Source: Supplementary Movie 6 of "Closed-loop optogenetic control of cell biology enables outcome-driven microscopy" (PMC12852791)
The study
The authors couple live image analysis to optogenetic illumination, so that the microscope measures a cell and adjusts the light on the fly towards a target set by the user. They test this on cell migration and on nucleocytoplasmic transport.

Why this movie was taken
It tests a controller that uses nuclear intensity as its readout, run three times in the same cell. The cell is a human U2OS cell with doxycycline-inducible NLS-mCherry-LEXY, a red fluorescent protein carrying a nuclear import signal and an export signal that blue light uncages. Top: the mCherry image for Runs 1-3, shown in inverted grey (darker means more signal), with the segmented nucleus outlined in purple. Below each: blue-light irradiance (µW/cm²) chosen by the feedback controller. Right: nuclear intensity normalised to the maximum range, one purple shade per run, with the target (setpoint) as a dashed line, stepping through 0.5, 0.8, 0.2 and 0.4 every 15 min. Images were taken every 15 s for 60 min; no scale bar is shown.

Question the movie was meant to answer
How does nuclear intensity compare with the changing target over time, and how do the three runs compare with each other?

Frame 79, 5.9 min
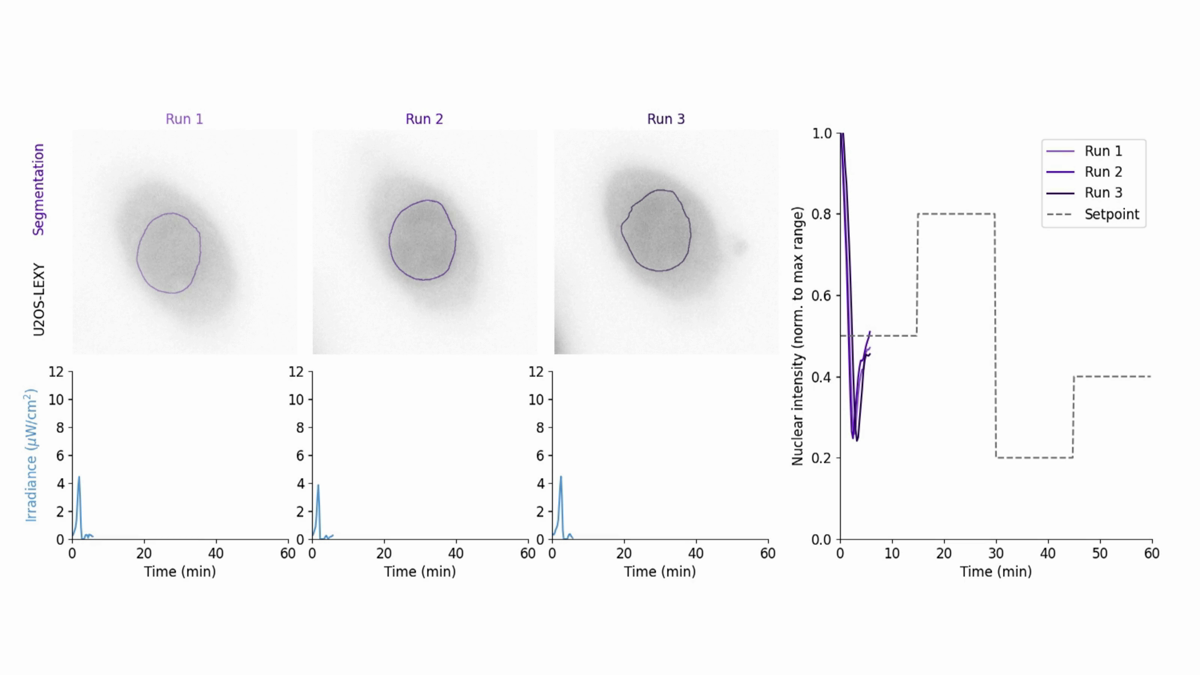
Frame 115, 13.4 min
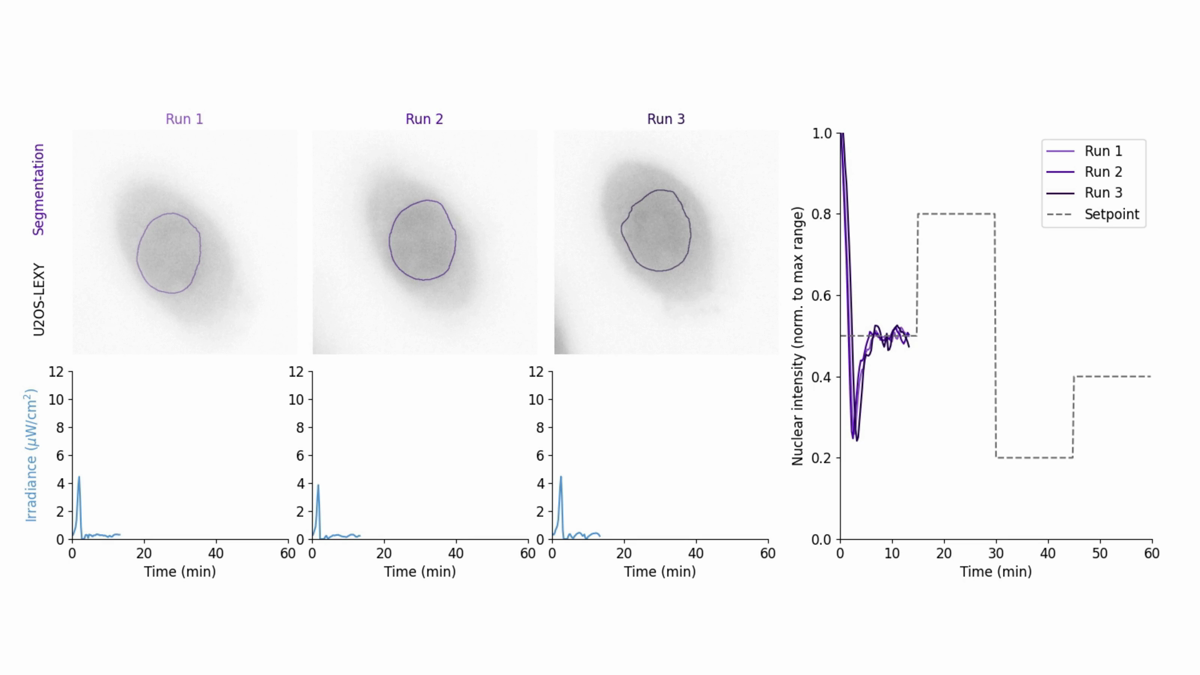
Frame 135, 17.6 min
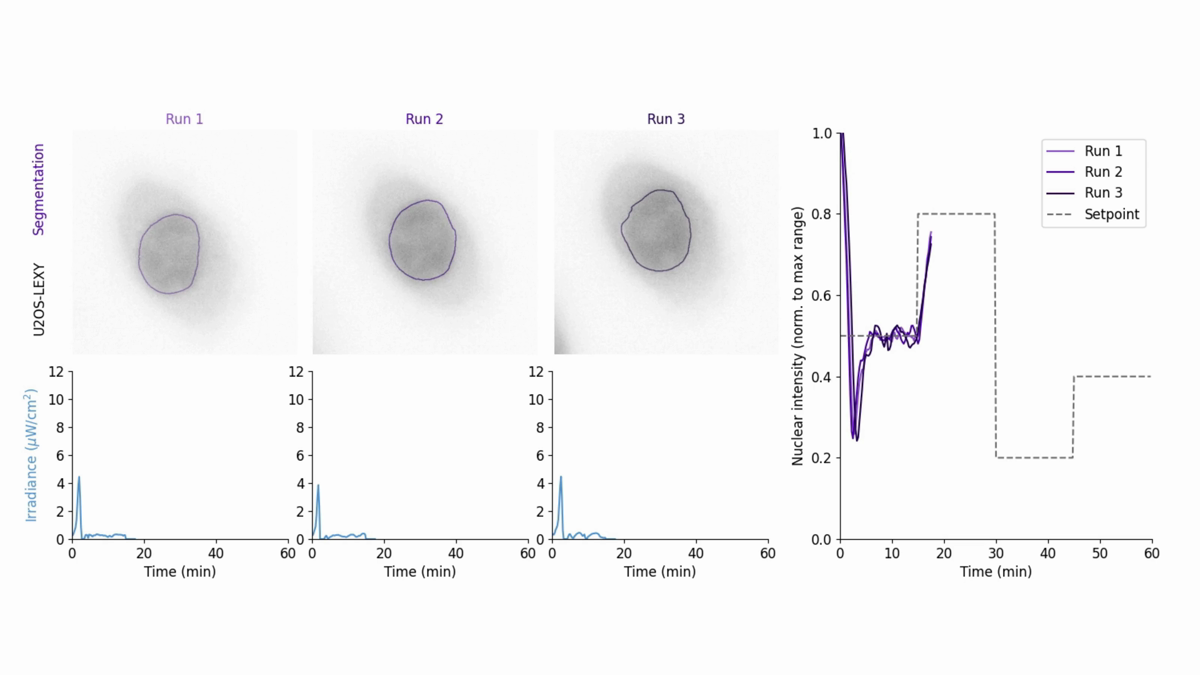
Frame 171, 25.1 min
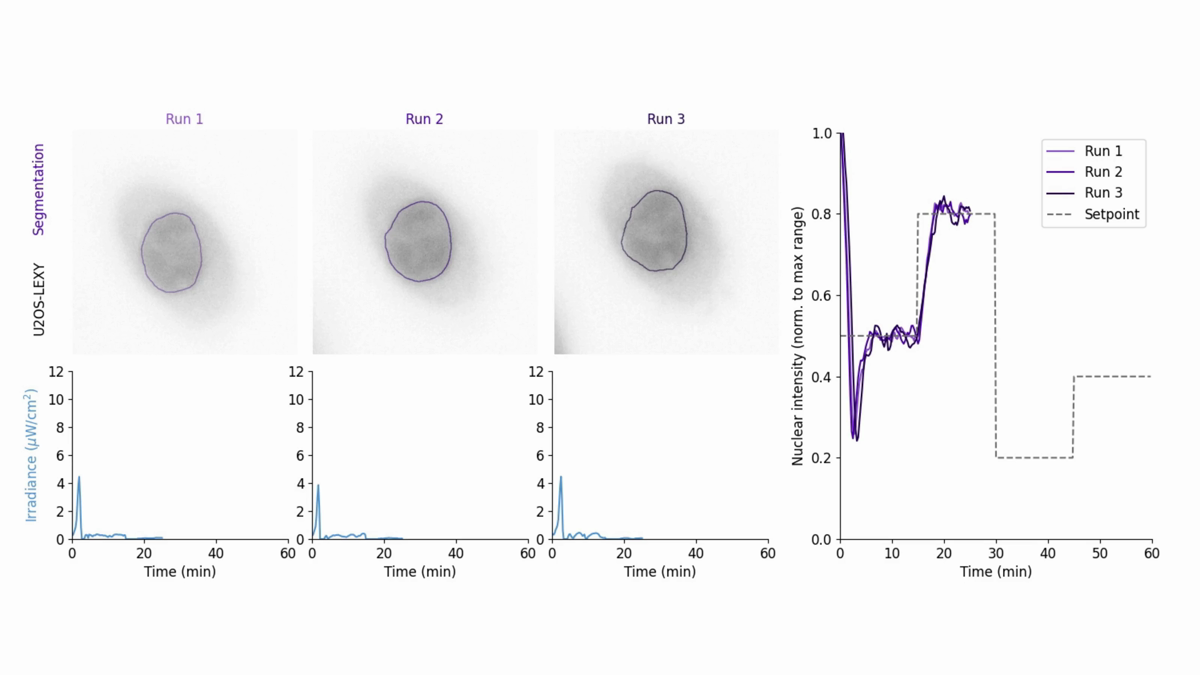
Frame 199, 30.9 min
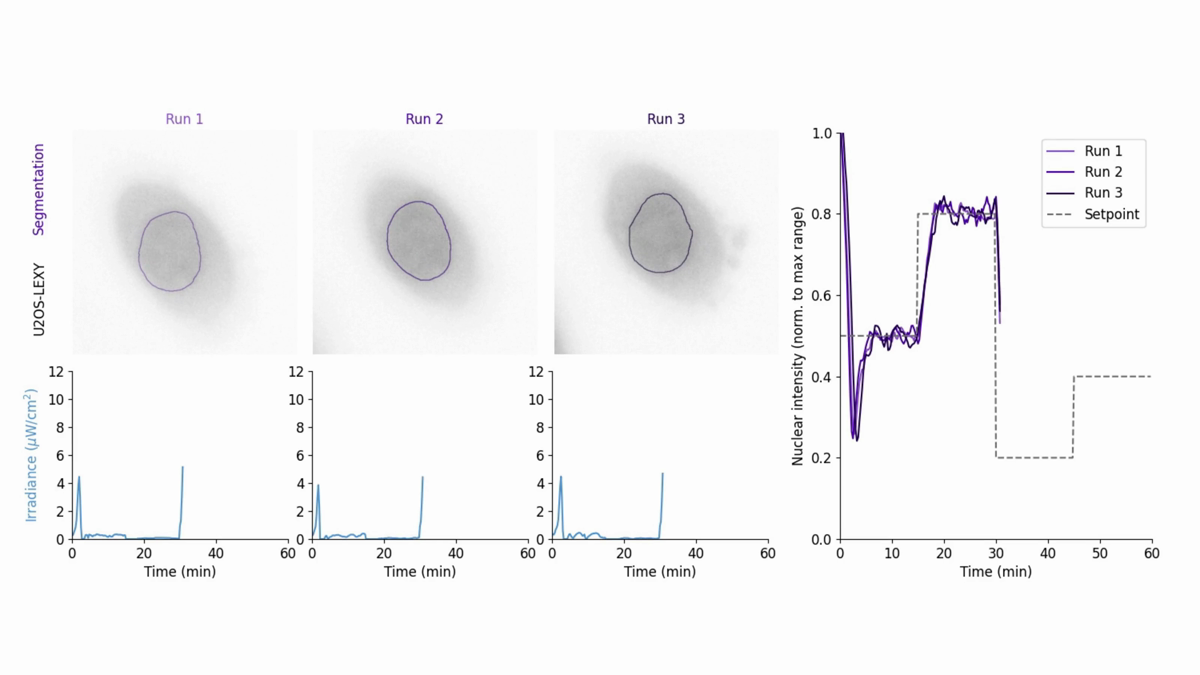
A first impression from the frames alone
Holding light rises steeply and nonlinearly as the nucleus is held emptier. Seen: holding takes about 0.1 µW/cm² or less at 0.8, 0.2-0.4 at 0.5, 0.4-0.6 at 0.4, and 1-2 at 0.2. The nuclear scale spans a factor of four, but the light spans more than ten. Known: import is constitutive, and light only opens LOV2 for export. Inference: holding a scarcer nuclear pool against import from a fuller cytoplasm needs a much larger open LOV2 fraction. The curve may bend further because LOV2 opening or CRM1 loading saturates, or because part of the nuclear pool cannot be exported. Such a curve would make low nuclear levels costly and sensitive to light, and high levels nearly free.

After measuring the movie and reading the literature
Emptying the nucleus takes disproportionately more blue light
To hold a light-exported protein at ever lower levels in the nucleus, the controller used 4 to 7 times more blue light at the lowest target than at the middle one in all three runs of two hand-measured cells' worth of data, as expected when the scale's zero is the emptiest state that light can reach and as the paper's own plots and model already show.

The cell imports its red reporter all the time; blue light uncages an export signal. Holding the nucleus at a target means finding the light at which export balances import. The first reader noticed that this light climbs steeply as the target falls.

The decisive test, fixed light in random order, cannot be run on these movies, so the cause is inferred. The observation is sound. In 3 of 3 runs of one cell the light is about 0.07-0.08 µW/cm2 at 0.8, 0.25-0.27 at 0.5, 0.41-0.51 at 0.4 and 1.07-1.89 at 0.2. The 0.8 value lies at the pixel limit; 0.2 against 0.5, a 4 to 7-fold step, is well resolved. A second cell, Movie 7, has the same shape in 3 of 3 cycles with a 0.2 hold, though its nucleus sat at 0.183 and was still rising. Its 0.5 hold costs about the same after darkness as after 0.2, but 0.2 always follows 0.8, so order is untested there.

One statement needs correcting. The nuclear axis is not a fourfold range of protein. Zero is the intensity left after maximum light. In the pixels the nucleus at 0.8 is only 1.4-1.7 times brighter than at 0.2, and plotted zero lies at 39-54% of full intensity, haze included. A target of 0.2 is a demand to come close to what light can achieve, so light must climb.

The authors' own four-state model, with light-linear activation, predicts this shape without refitting: 3.3-fold from 0.5 to 0.2, 95% range 2.7-7.2 across their published rates. Against a clean match, Run 1 and Movie 7 lie at the upper edge of that range, and absolute light in Movie 6 is reached by only 2-6% of draws. Saturation of LOV2 or CRM1 and a pool that cannot be exported give the same curve and cannot be told apart.

The paper already plots the irradiance of these runs (Supplementary Fig. 5b) and of other cells (Fig. 3c, f). It calls the dynamics nonlinear and raises proportional gain 30-fold at the empty end; Supplementary Fig. 16 shows why. Only the numerical curve is unstated. Graded LOV2 nuclear responses to light are also known.

A side observation, in one cell: across runs the dark nucleus brightens by 23% and the floor by about 60%, while the light-movable span does not grow. Limited export capacity is possible, but later runs needed less light at 0.2, not more, and haze, focus or recalibration could produce it.

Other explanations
(a) Saturation of LOV2 opening or CRM1 loading versus a non-exportable or out-of-focus background. Not separable: u=K(1-s)/s results both from saturating activation and from unsaturated export above a fixed background (rms ln error 0.13-0.20 in the Movie 6 cell, 0.31 in Movie 7, where it fits poorly). Unsaturated export with the pixel floor taken as exportable protein under-predicts the 0.2 hold (rms 0.23-0.49). This is about the mechanism within the best explanation, not an alternative to it.

(b) Controller artefact (gain schedule, windup). Near zero error a PID settles at the light the cell needs (established), and Movie 6 holds are flat. In Movie 7 the 0.2 holds have not fully settled, so part of that steepness may be controller residue. About 8%.

(c) Target order or hysteresis. Movie 7's 0.5 hold costs 0.070 after the dark start and 0.063, 0.064, 0.051 after 0.2. This speaks against order at 0.5 in one cell; 0.2 always follows 0.8 in both movies, so order is untested at 0.2. About 8%.

(d) Digitisation. Affects 0.8 only; 0.2 against 0.5 is well resolved. About 2%.

(e) Bleaching. Light falls again at 0.4 after 0.2, and cell signal does not decline in Runs 1 and 2 (Run 3 mask includes a neighbour). About 2%.

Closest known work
- PMC12852791 (source; opened): nearest. Same cell and data, irradiance plotted, nonlinear model and gain schedule given. Left as new: only the numerical hold curve and the physical meaning of the scale's zero in this cell.
- PMC4748110 (LEXY; passages read): same tag; passages show no holding curve.
- PMC8387026 (iLEXY; passages read): says depletion could be graded by light intensity or duration; embryo viability graded with intensity; no closed-loop hold.
- PMC4104460 (LINuS; passages read): LOV2 nuclear import graded at 1, 10, 32 and 100% light; opposite direction, open loop.
- PMC9442306 (optoYAP; passages read): graded nuclear accumulation at three laser powers.
- PMC9019726 (Bicoid-LEXY; passages read): LEXY typically gives about a 5-fold nuclear change; no light titration in the passages.

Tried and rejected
- Physical nuclear scale to explain Run 1's extra light at 0.2: Run 1 is emptier there (0.51 of dark versus 0.59-0.60), but nuclear/dark ratio and N/C fit pooled light no better than the plotted scale (rms 0.16, 0.20 versus 0.15). Run 1's excess stays unexplained.
- Light proportional to depletion (1-s): rejected.
- Unsaturated export with the pixel floor: under-predicts the 0.2 hold.
- Model with published rate spread: shape covered, absolute light in Movie 6 near the top of the range.
- First Run 3 outline mask failed and was replaced. One script crashed and was redone.

